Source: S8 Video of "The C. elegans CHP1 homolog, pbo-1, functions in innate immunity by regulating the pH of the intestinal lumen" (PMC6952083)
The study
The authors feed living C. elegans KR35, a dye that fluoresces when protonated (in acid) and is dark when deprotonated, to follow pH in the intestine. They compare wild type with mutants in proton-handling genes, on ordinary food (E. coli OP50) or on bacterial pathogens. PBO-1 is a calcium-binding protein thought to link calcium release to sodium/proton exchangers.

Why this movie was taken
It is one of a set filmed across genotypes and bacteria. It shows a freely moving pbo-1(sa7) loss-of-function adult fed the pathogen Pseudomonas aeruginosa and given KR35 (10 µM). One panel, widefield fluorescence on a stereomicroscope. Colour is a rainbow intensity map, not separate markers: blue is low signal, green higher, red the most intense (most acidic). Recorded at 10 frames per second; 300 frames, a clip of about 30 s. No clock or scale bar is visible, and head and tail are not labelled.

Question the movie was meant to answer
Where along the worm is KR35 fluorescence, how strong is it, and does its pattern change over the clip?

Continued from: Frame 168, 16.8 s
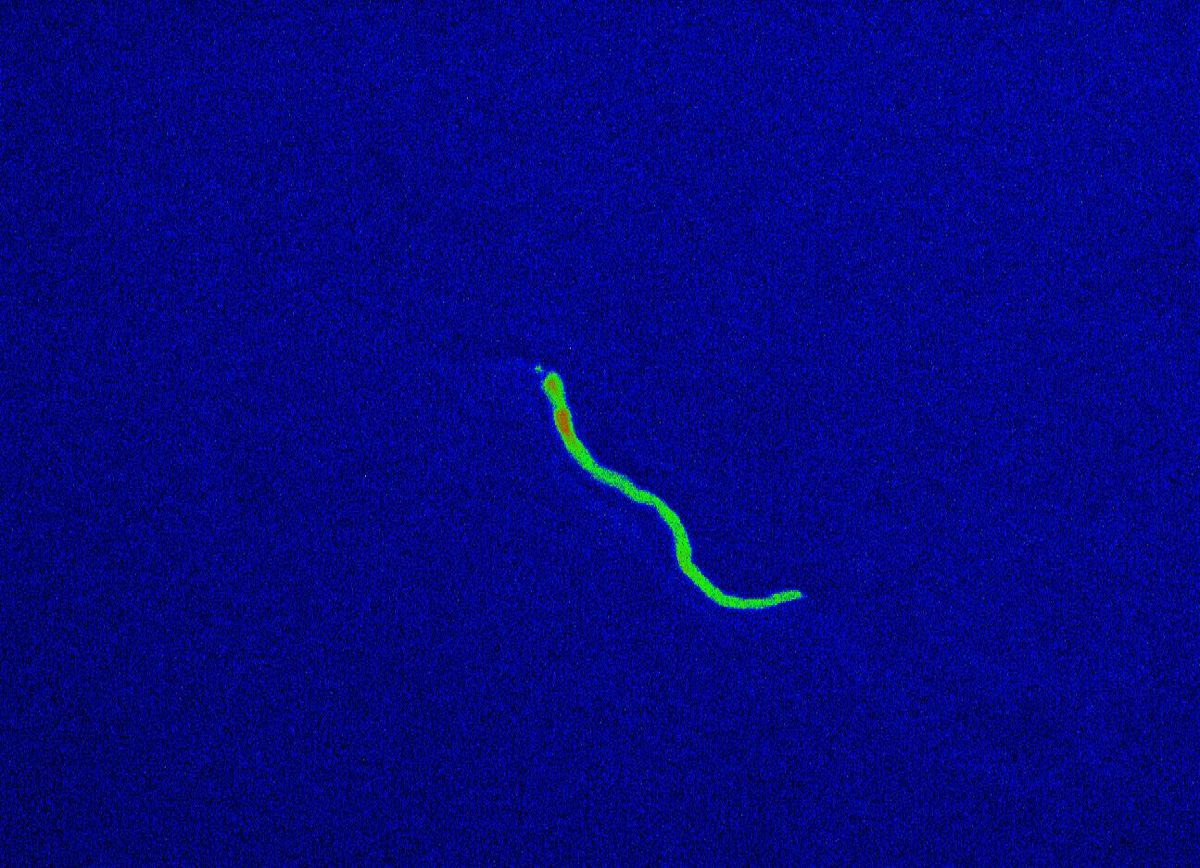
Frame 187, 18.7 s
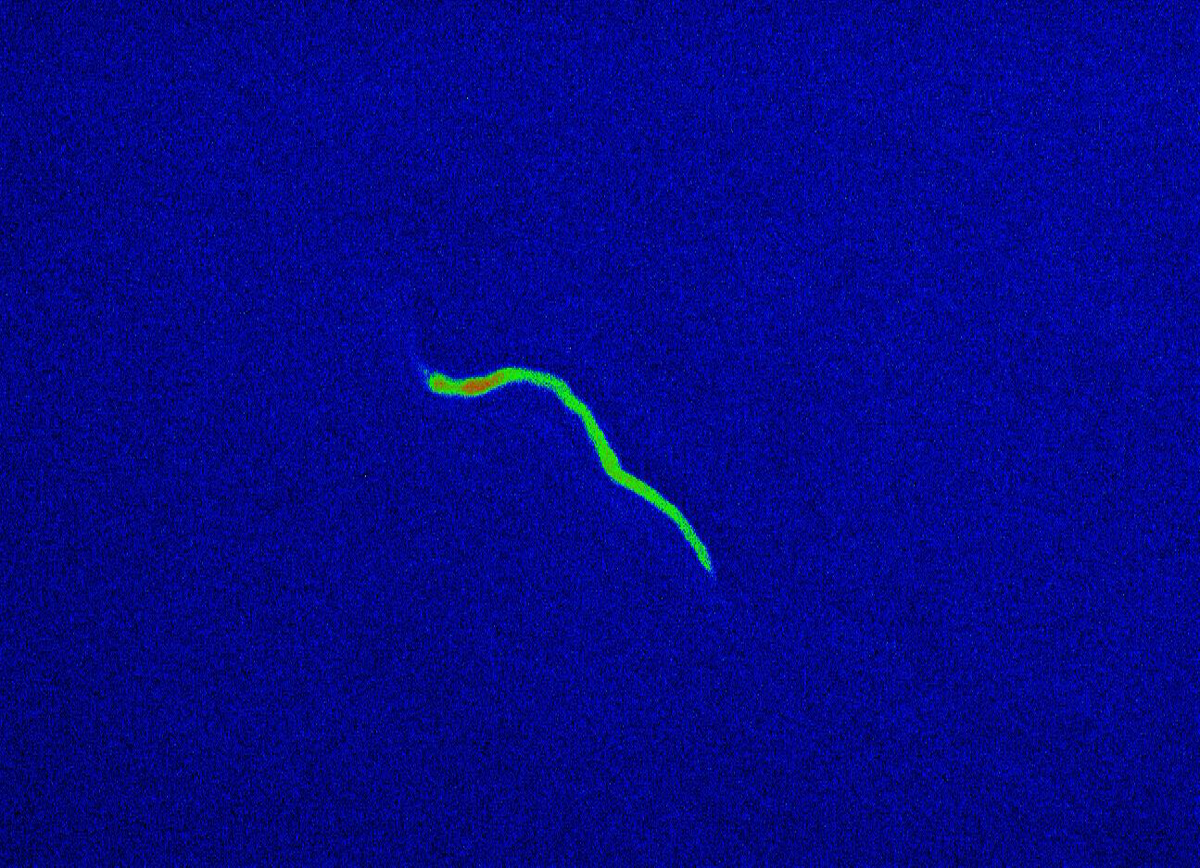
The worm makes a smooth forward run, with almost no passive displacement this time. Head and neck muscles swing the faint head extension to one side by 17.4 s and to the other by 18.4 s, a half-swing of about 1 s that fits the 2.4 s rhythm seen earlier. The anterior gut follows it over a new crest. That crest stays nearly fixed on the substrate from 17.4 to 18.7 s while the gut slides through it, so body-wall contraction again becomes thrust with little slip.

The rear anterior stretch keeps the strongest KR35 signal as it rides over the crest and into the next, opposite bend. Its intensity therefore doesn't depend on which way the body curves. The front stretch has not regained the strength it had before the probable expulsion: it stays between the rear stretch and the mid-gut level through both head swings. A deficit lasting 4 s across different postures is hard to blame on one tilted head position, so lost contents or a higher local pH are real possibilities, alongside a slow focus change.

The mid and posterior gut stay moderate, no acid front spreads, and stained gut length is unchanged.

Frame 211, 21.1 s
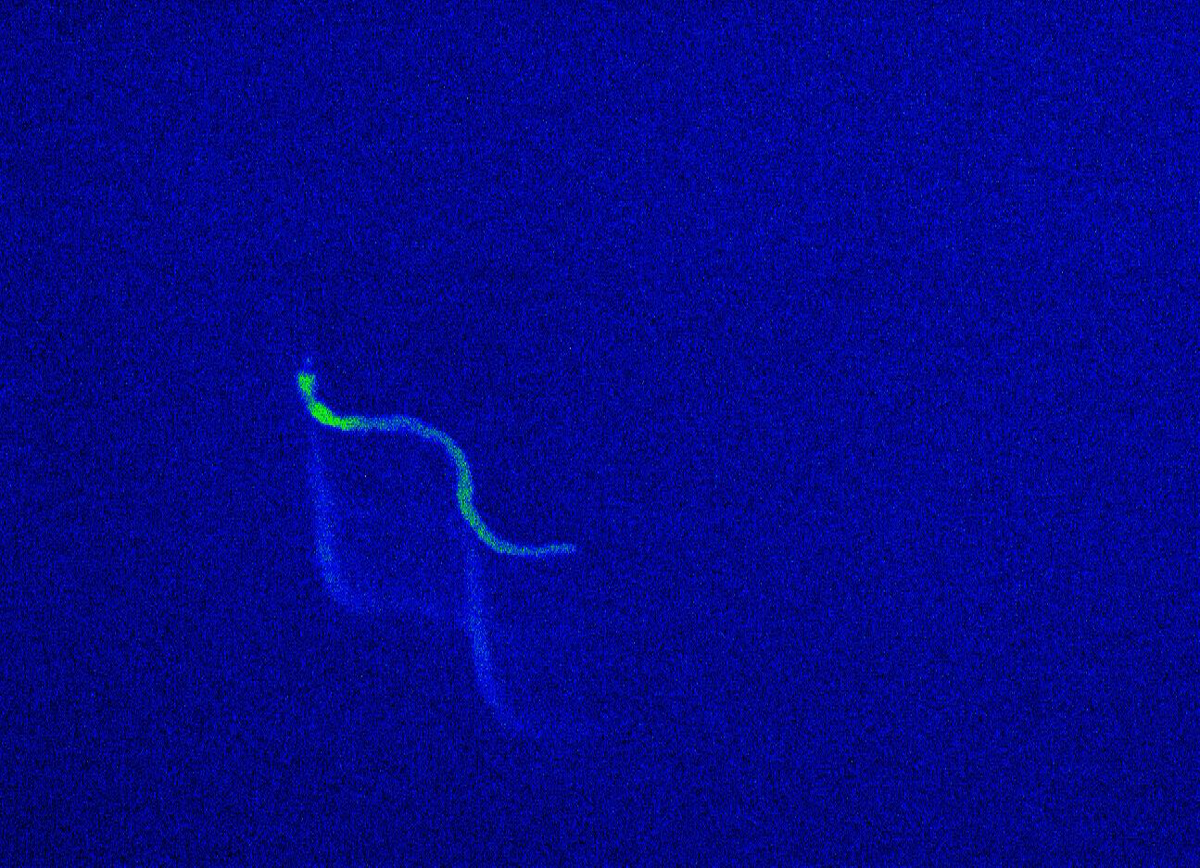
The worm completes about one full undulation, with its neck and anterior gut returning at 20.7 s to the posture of 18.7 s. That 2 s cycle is close to the earlier rhythm, so the motor circuit is still producing steady forward crawling. Until 19.9 s, body-wall muscles push the gut through a nearly fixed trough, advancing it by roughly 40% of its stained length. Plate or stage movement then carries the whole worm forward at 20.2 to 20.5 s and rearward by about three-quarters of its gut length at 20.8 to 21.0 s.

The rear anterior stretch keeps the strongest KR35 signal through the whole bend cycle to 20.7 s, further showing that its intensity belongs to that gut region. The front stretch stays weaker. The drop at 21.1 s is not deprotonation: a faint displaced copy shows the plate or stage moved during the exposure, and gut segments lying along the shift stay brighter than those across it. The anterior gut still outshines the rest.

No acid front appears in the 6 s after the probable expulsion, so the gut does not show a delayed wave either. No second crumpling or gut shortening is seen, as expected well within one cycle.

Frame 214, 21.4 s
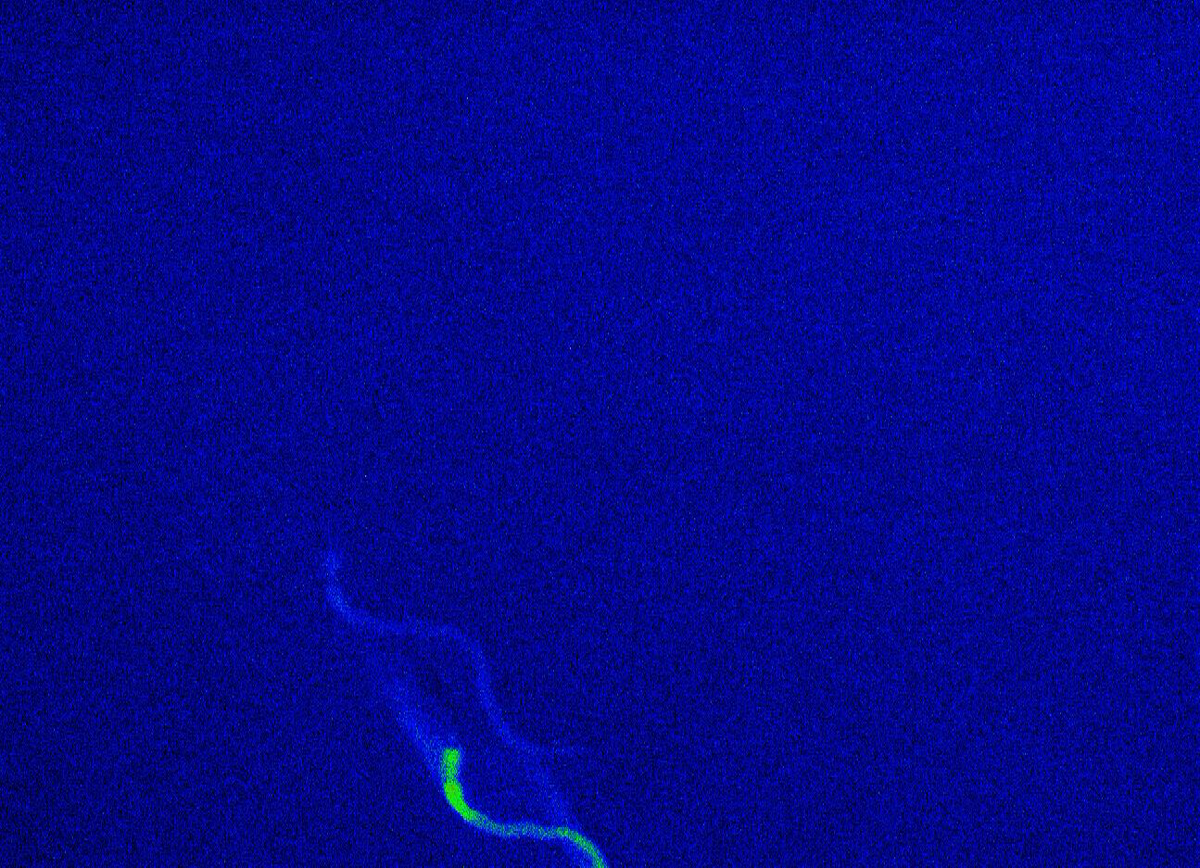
The worm hardly moves by its own muscles in these 0.3 s. Its body-wall bends keep almost the same shape while the whole animal is carried rearward twice, the second time by about half its stained gut length within 0.1 s. That is far faster than crawling, so the plate or stage moved.

Between the shifts, at 21.2 and 21.3 s, KR35 is back to full strength along most of the gut. This confirms that the drop at 21.1 s was motion blur, and the dim, doubled gut at 21.4 s has the same cause. Protonated dye is again strongest in the rear anterior stretch, with a weaker gap ahead of it. The front stretch is brighter than in the preceding seconds but still below its neighbour and below its level early in the clip. Two sharp views cannot show whether its acid or dye is really being restored, or whether focus has improved.

Stained gut length is steady through 21.3 s. By 21.4 s the posterior gut is out of view and can't be judged.

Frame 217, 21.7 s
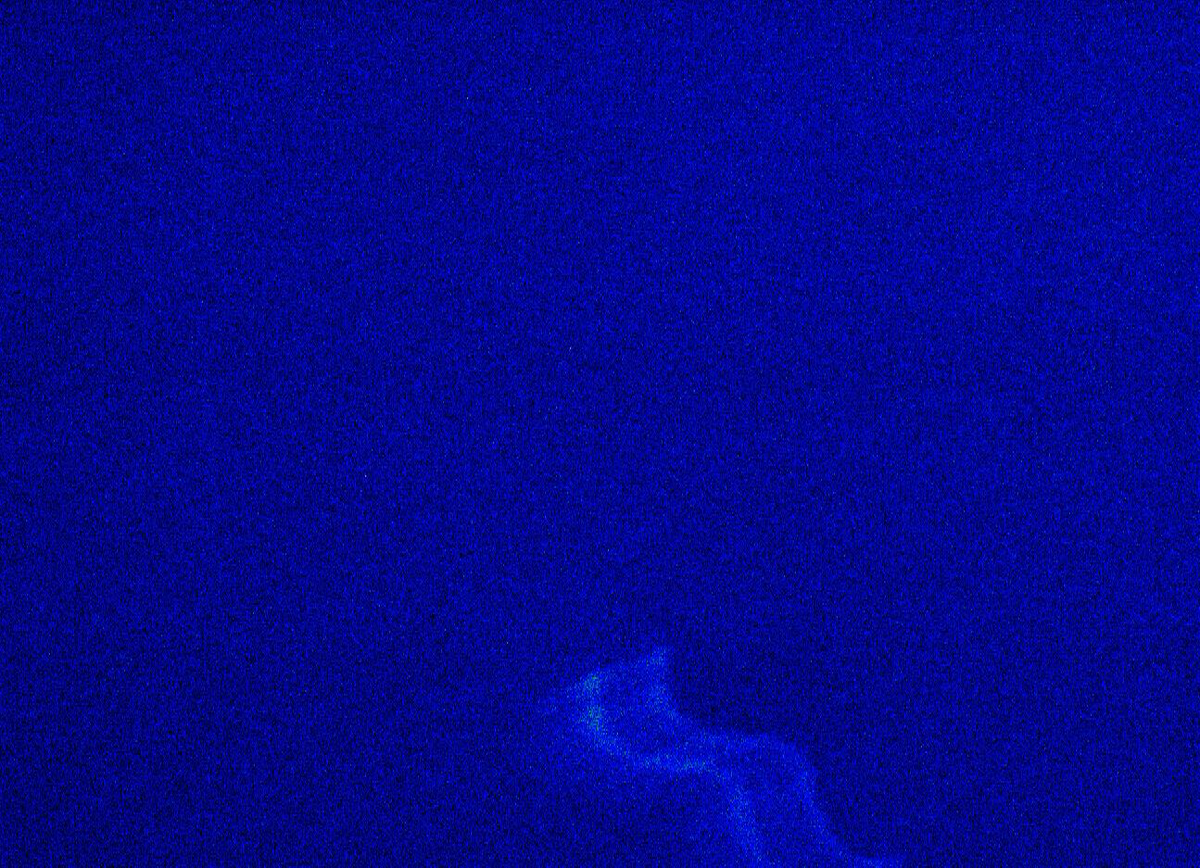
The worm itself does almost nothing in these 0.3 s: its anterior gut keeps the same bend from 21.4 to 21.6 s, and even at 21.7 s the smeared copies repeat that shape. The body is carried sideways and then toward the head side without a bend travelling along it, so the plate or stage is still being moved, probably to bring the animal back into view.

The sharp view at 21.5 s is the useful one. Protonated KR35 is at full strength in the rear anterior stretch, weaker in the front one, with a gap between them and moderate signal behind. The tiny spot of dye just ahead of the gut is again separate from it, consistent with the rear pharynx or its valve. The near-total drop at 21.7 s is motion blur, since neutralising the whole visible lumen within 0.1 s is implausible. The posterior gut stays out of view, so a contraction or expulsion there could not be seen.

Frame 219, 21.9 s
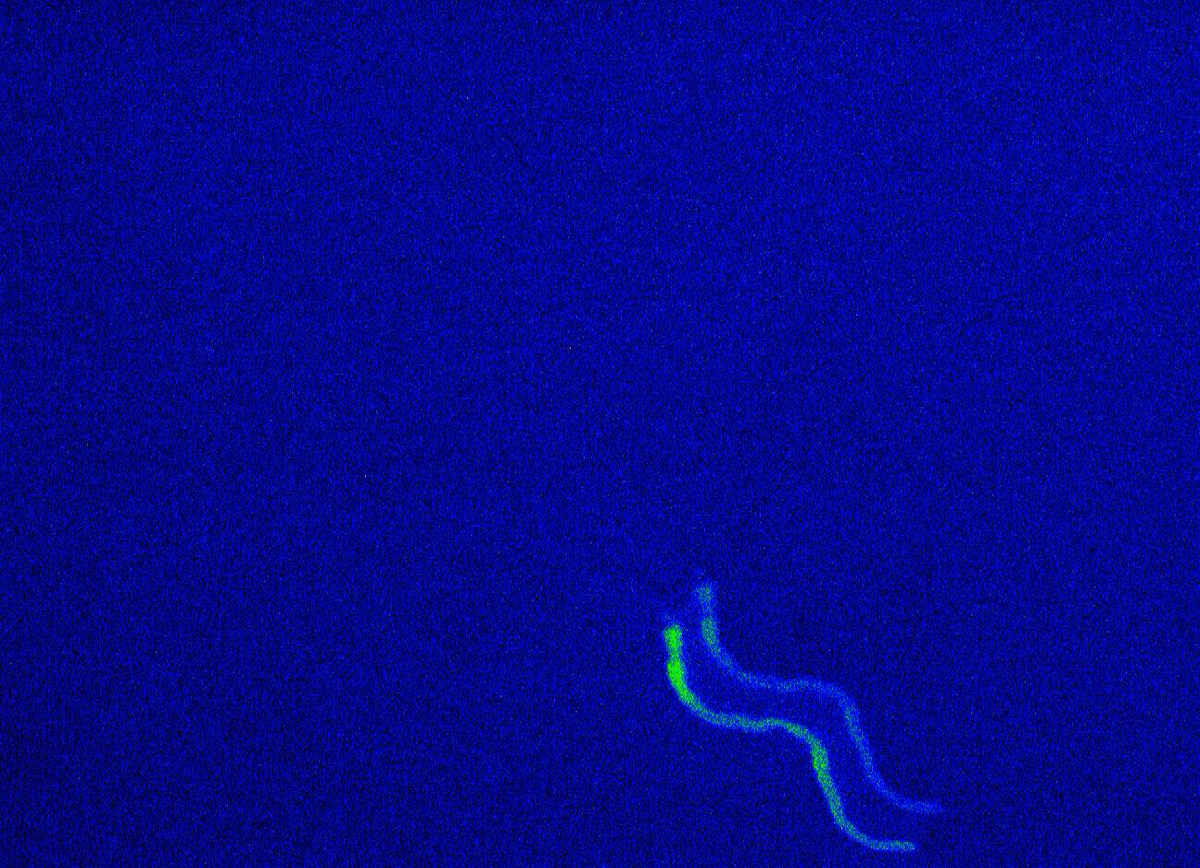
The worm holds nearly the same posture over these 0.2 s, while the plate or stage carries it back fully into view. At 21.8 s most of the protonated KR35 signal has returned, though the gut's edges are still smeared, so the near-total loss at 21.7 s was motion blur. The two dim copies of the gut at 21.9 s have the same shape, so another shift during the exposure has split the light between them, and the lumen has not lost acid.

The posterior gut, hidden since 21.4 s, can be judged again. It still tapers to a thin, weaker end and shows no obvious shortening or crumpling.

Both anterior stretches remain strongest, the rear one more so. A third, weaker stretch in the posterior half is slightly brighter than its neighbours, perhaps from thicker lumen contents or locally lower pH. Signal along the rest of the gut stays moderate, with no front travelling.

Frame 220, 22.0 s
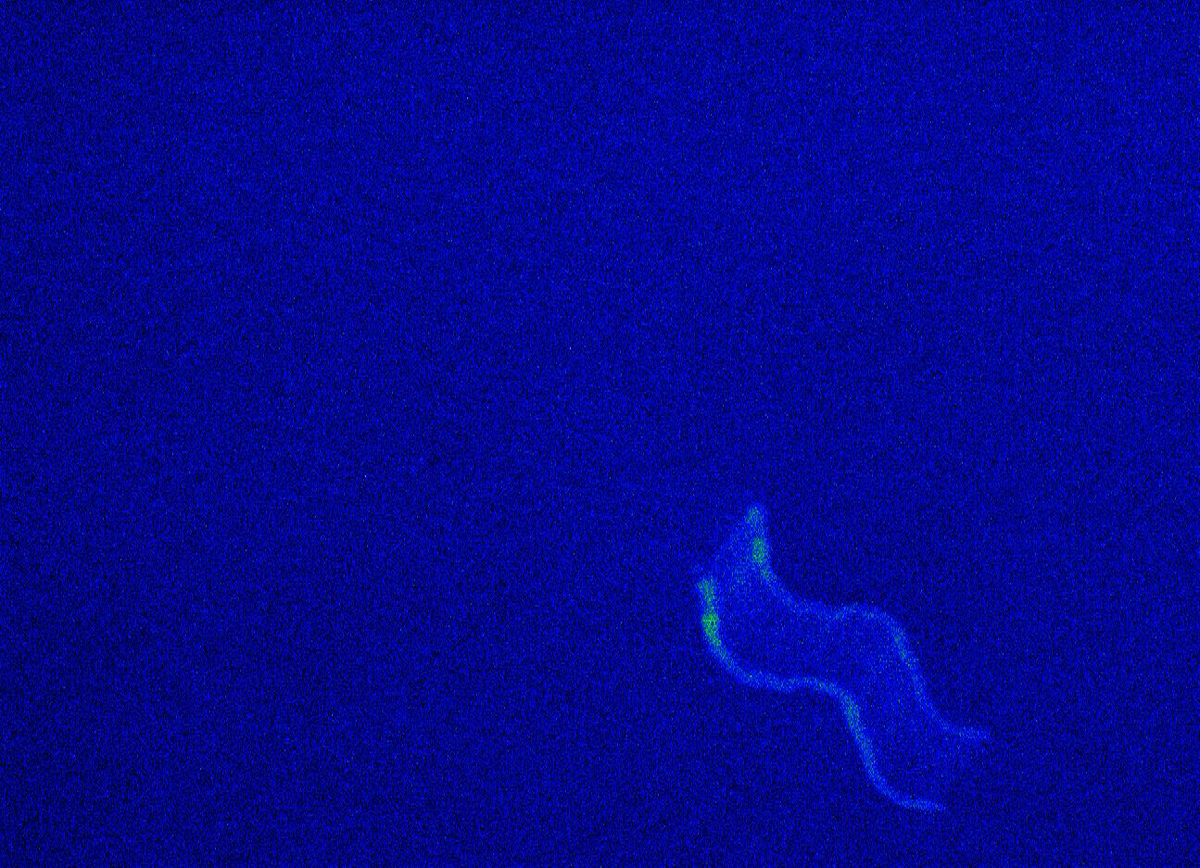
The worm's own state doesn't visibly change in this 0.1 s: its body-wall muscles hold the same bends while the plate or stage carries it further toward the head side. The gut starts this exposure where the previous one left it and ends in a second, parallel position with a faint smear between, so this is one animal moved in steps, not crawling.

The dimmer KR35 signal along the whole gut is light shared between the two positions and the smear, not deprotonation. Relative intensity is more informative: both copies show the same order, with the rear anterior stretch strongest, the front one next, and the mid and posterior gut weaker. The slightly brighter stretch in the posterior half is still faintly visible, so it is probably a real local feature of the lumen. Stained gut length is unchanged, with no sign of a posterior contraction.

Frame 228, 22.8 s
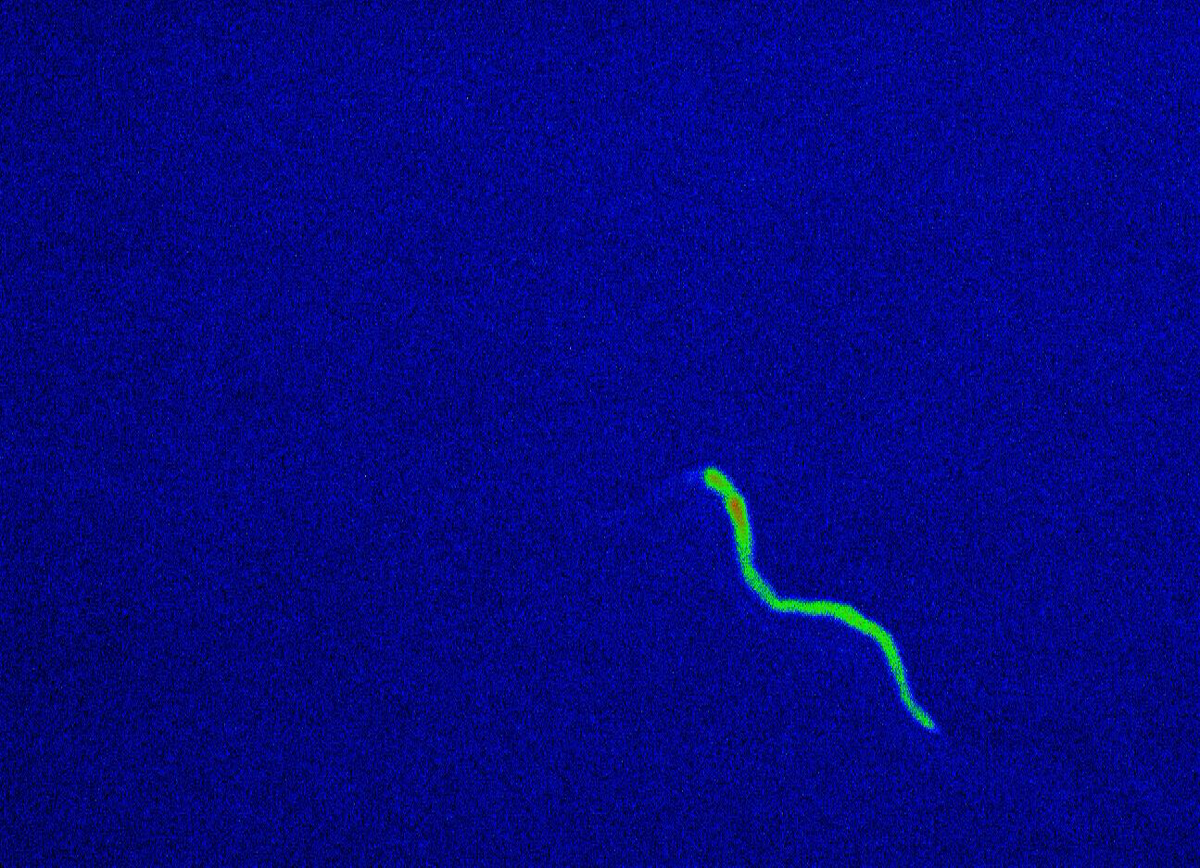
The worm's motor circuit drives it forward again once it comes to rest in its new place. From 22.1 s, body-wall bends pass tailward: the hook in the posterior gut straightens by 22.8 s as its bend runs off the tail, while neck muscles keep the faint head extension curved to one side and the front of the gut turns after it. The gut advances only about one-eighth of its stained length. A larger step between 22.5 and 22.7 s, nearly equal at every point, may include a small plate or stage shift.

Protonated KR35 is back to full intensity at 22.1 s, confirming that the dimness at 22.0 s was motion blur. The rear anterior stretch stays strongest, and the front one is next. The slight overall dimming by 22.8 s is no larger than earlier fluctuations and affects mid and posterior gut as well, so focus is a likelier cause than local deprotonation. Stained gut length hardly changes and no front travels: the standing pattern persists, with no evident defecation contraction.

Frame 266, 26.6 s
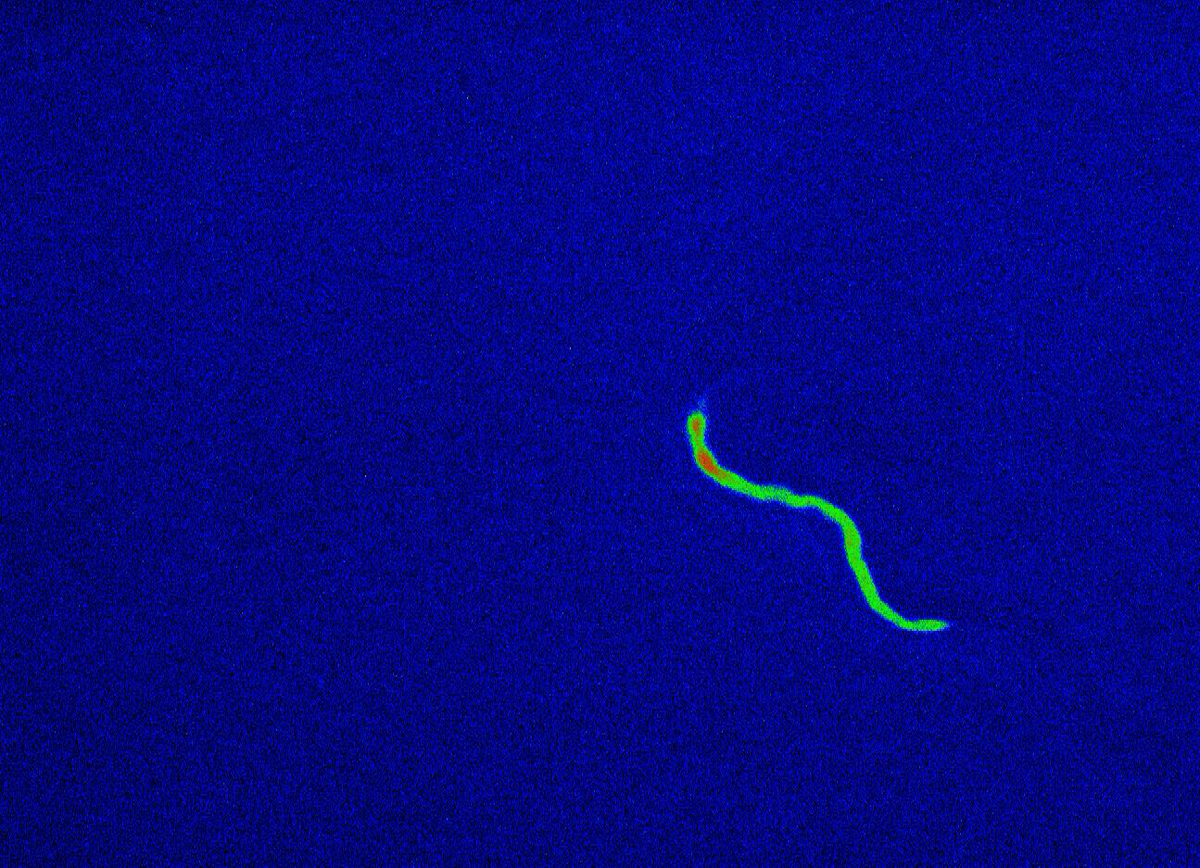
The worm reorients by backing up, steering to the other side, then backing again. From 23.0 to 23.8 s its gut slides tail-first by about a quarter of its stained length through bends that stay nearly fixed on the substrate, and a hook re-forms at the tail. A plate shift would not move bends along the body, so this is a true reversal, longer than the brief slip near 3 s. Command interneurons have probably switched drive to the backward motor neurons. Forward crawling resumes at about 23.9 s, and by 25.3 s neck and body-wall muscles have curled the anterior gut toward the opposite side. Backing begins again at about 25.8 s and covers nearly 0.3 of the stained length by 26.6 s, while a plate or stage shift at 26.3 s moved the whole animal too.

KR35 stays strongest in the rear anterior stretch through both crawling directions and the deep turn. The front stretch, weak since the probable expulsion near 14.6 s, brightens from about 26.2 s toward its earlier level, so its loss was reversible, by returning contents or acid, or by better focus. No front travels and stained gut length is unchanged.

